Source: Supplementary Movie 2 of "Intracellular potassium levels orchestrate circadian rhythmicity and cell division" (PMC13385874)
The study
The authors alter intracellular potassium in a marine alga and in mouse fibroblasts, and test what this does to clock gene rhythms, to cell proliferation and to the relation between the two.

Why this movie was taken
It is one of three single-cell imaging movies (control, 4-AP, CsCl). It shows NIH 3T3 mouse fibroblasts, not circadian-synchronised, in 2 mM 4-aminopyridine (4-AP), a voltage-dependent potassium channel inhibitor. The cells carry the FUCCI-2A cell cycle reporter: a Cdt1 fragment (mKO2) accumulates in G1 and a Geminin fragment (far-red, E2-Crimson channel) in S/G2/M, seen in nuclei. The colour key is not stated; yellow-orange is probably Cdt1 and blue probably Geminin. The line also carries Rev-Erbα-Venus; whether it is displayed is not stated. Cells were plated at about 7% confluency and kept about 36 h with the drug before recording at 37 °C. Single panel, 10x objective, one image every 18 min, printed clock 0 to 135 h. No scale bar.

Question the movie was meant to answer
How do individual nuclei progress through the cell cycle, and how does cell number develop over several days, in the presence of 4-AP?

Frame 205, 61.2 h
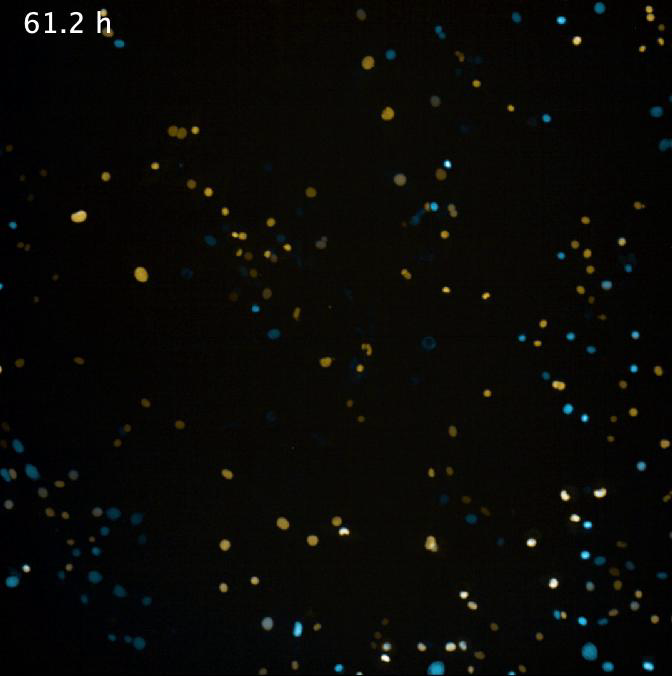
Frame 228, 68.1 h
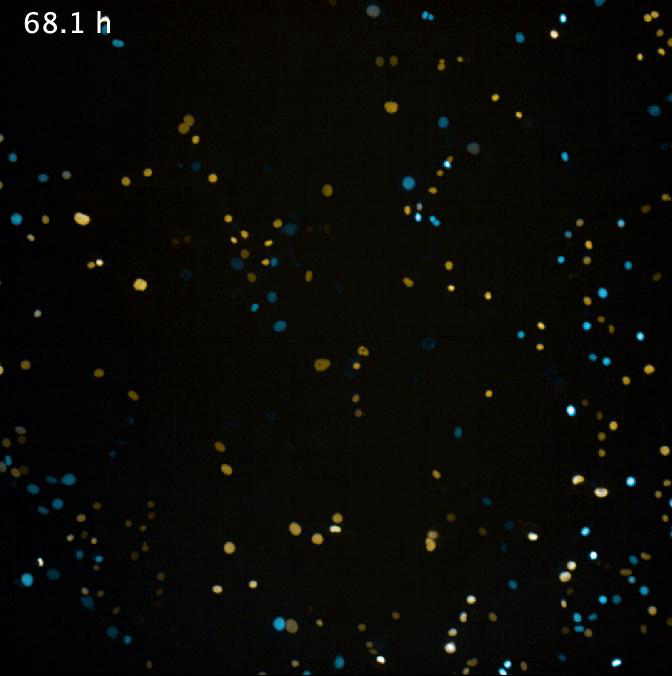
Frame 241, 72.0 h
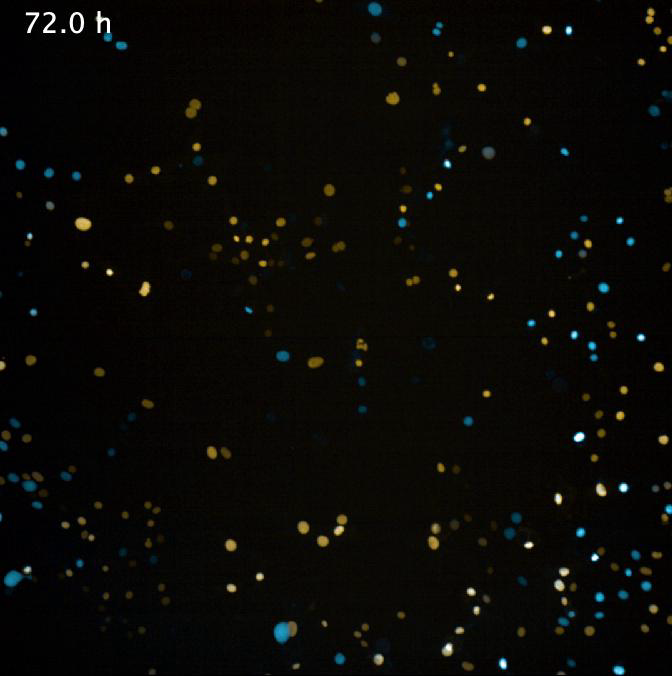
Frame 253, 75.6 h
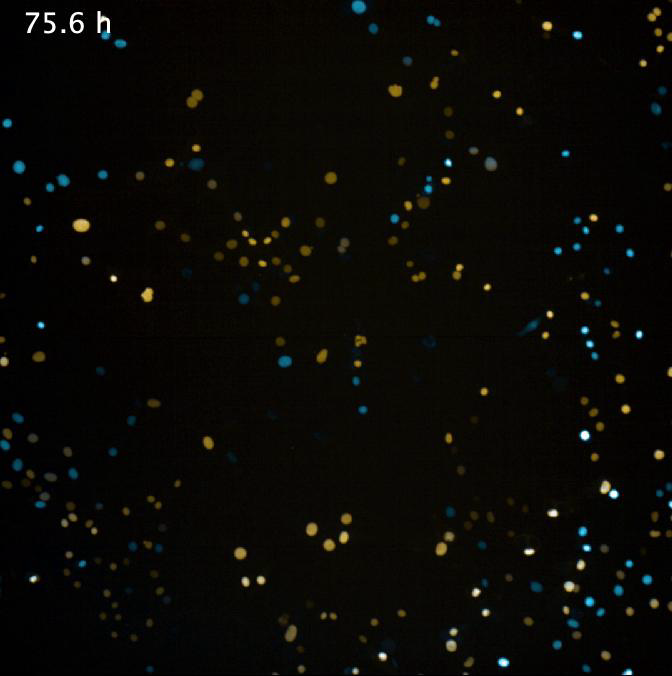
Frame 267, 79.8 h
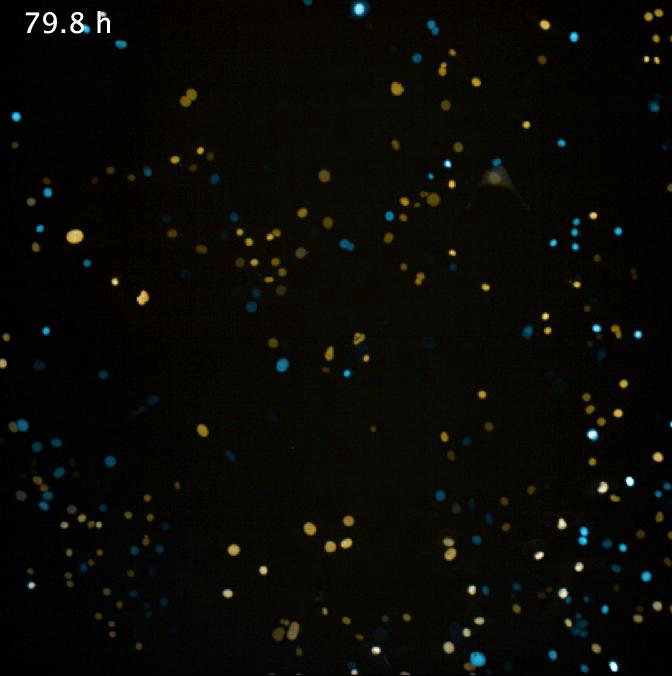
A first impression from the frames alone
One cell runs the full detour: G2 exit without mitosis, about 30 h in G1, S re-entry, then an apparent three-way division. In the frames, one Geminin-positive nucleus holds signal for about 25 h. It exchanges Geminin for Cdt1 while staying single at 85 to 88 h, sits large in G1 until about 119 h, and is Geminin-positive again by about 126 h. It broadens near 130.5 h and leaves three weak signals at 132.3 h. Early APC/C-Cdh1 activity giving a tetraploid G1, then multipolar mitosis from doubled centrosomes, would explain this; that part is inference. It would show one route by which stressed fibroblasts become genome-unstable yet keep cycling.

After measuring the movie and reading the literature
Fibroblast skips mitosis, cycles again, splits in three
In one traced lineage of a drug-treated mouse fibroblast culture, a division apparently left two nuclei in one cell; a descendant later lost its G2 marker without dividing, regained it, and broke into three unequal nuclear bodies, so any genome doubling probably began earlier than the first reader thought.

What cannot be tested comes first. The movie has no DNA, centrosome, membrane or CDK marker, so ploidy, spindle poles, cell number at the end and the role of APC/C-Cdh1 stay untested. A dependence on 4-AP is not shown: the skip also occurs in the control and in CsCl.

The first reader's sequence is real, in one cell. The nucleus was followed for 80 h. It becomes Geminin-positive at 57-60 h, remains so for about 25-28 h, and between 84.6 and 89 h trades Geminin for Cdt1 as a single nucleus; all 16 frames 273-288 were viewed. A neighbour dividing at frames 209-213 shows what mitosis looks like here: Geminin fills the round cell, two bodies appear, and the daughters are nearly dark. None of this happens at the exchange, so mitosis was skipped. Geminin returns from about 118 h, fills the cell at 130.2 h, and three unequal bodies are present from 132.3 to 135 h. Whether they are three cells is open.

Two findings change the interpretation. First, the ancestor was probably already binucleate. A mitosis at about 29 h leaves two nuclei in contact. They become Geminin-positive together, form one mitotic disc at about 48 h, and give two daughters, of which this cell is one. The skip would then have doubled a tetraploid cell, not created one. Disc widths read by eye agree, but nuclear area does not help, because it follows flattening: it was smallest in the Geminin plateau. Second, Cdt1 returns from about 65 h, some 20 h before Geminin is lost, although display saturation makes its size approximate.

Five skips were accepted by eye in 4-AP, one in the control and one in CsCl. Raw candidate counts, 14, 206 and 9, do not favour 4-AP, and most control candidates were not viewed. Re-entry with a three-way division was seen once.

The source paper reports slow cycles, arrest and no substantial nuclear abnormality. Its 4-AP trace in Fig. 4b is compatible with a skip, and Supplementary Fig. 4f has a longer tail of nuclear areas. Unchanged roundness and phase timing (S4e, S4o) speak against skips being common. That skips inflate the reported periods is only a possibility.

Mitotic bypass and multipolar division of tetraploid 3T3 cells are in print (abstracts only, none opened). This is a new case of a known kind; what it adds is a continuous lineage.

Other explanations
Missed division at 85-88 h: 16 of 16 frames from 273 to 288 viewed, one nucleus throughout, no sister. Probability 0.03.
Track swap: neighbours stay separate and yellow while this one changes colour. Probability 0.02.
Mitotic slippage: needs cell-wide Geminin for at least one frame; none seen, but the lobed compact nucleus at 276-284 leaves some room. Probability 0.08.
Fusion giving the large nucleus: no neighbour is lost at the exchange, by eye. Probability 0.02.
Two touching sister cells instead of a binucleate ancestor: one disc and two products, not four, argue against it, in one case and two frames. Probability 0.2.
Two daughters plus a fragment, or one daughter binucleate: the three bodies are unequal, one is small, and there is no membrane marker; a dim yellow neighbour also vanishes at 439-440, though all three bodies at 442 are Geminin-tinted. Probability 0.4 for fewer than three cells.
Dying division: the bodies stay weak for the last 2.7 h, too short to decide.
4-AP as the cause: not established; skips also occur in control and CsCl.

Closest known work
No literature paper was opened, only titles and abstract openings, and the call budget is spent; the only paper opened is the source, PMC13385874. Novelty is therefore not claimed beyond a new case.
PMC7619399 (not opened), nearest: cyclin E replicative stress causes G2 arrest, and p53-p21 with Wee1 leads to mitotic bypass and genome duplication. Same: G2 exit without mitosis. Differs: trigger.
PMC12316910 (not opened): DNA damage in G2 causes bypass of mitosis, giving tetraploid cells arrested in G1. Same: G2 collapse to G1. Differs: this cell re-enters S.
PMC3208627 (not opened): live imaging of tetraploid human and mouse cells including 3T3; p53 loss raises multipolar mitosis. Same: multipolar division in 3T3-type cells. Differs: no skip in the abstract.
PMC5177773 (not opened): FUCCI, H2B and tubulin tracking of endoreplicating giant cancer cells after paclitaxel. Same: FUCCI time-lapse of endocycling cells. Differs: cell type and drug.
PMC10614354 (not opened): polyploid dynamics in an NIH/3T3-derived line. Same: background. Differs: PEG and vinblastine.
One search for 4-AP with polyploidy or binucleation gave no match; that is weak evidence of absence.
What is left as new: one continuous lineage joining a likely cytokinesis failure, a skip, re-entry and a three-way division in 4-AP.

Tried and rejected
Automatic search for Geminin-to-Cdt1 exchange without mitosis in all three movies. It recovered the known cell (frames 275-292). Loose candidates: 14 in 4-AP, 206 in the control, 9 in CsCl. This count speaks against enrichment in 4-AP as it stands; I think most control hits are track swaps in a dense field, but I did not check them one by one.
Strict candidates: 4 in 4-AP (4 of 4 viewed and accepted, including the known cell), 4 in the control (1 of 4 viewed, accepted), 1 in CsCl (1 of 1 accepted). One more 4-AP cell was accepted from the loose list, so 5 cells in 4-AP in all. The other 9 loose 4-AP hits, 205 control hits and 8 CsCl hits were not individually accepted or rejected.
Uncurated mitotic-spread counts: 334 in 4-AP, 1,443 in the control; the CsCl line was cut off in the output. No rate or enrichment is claimed.
An earlier tracker lost the cell at about frame 224 and at about 170 and was replaced. A check failed on import and a check printed nothing; neither is used. A missing test, curating all control candidates, could not be run because the calls are used up.

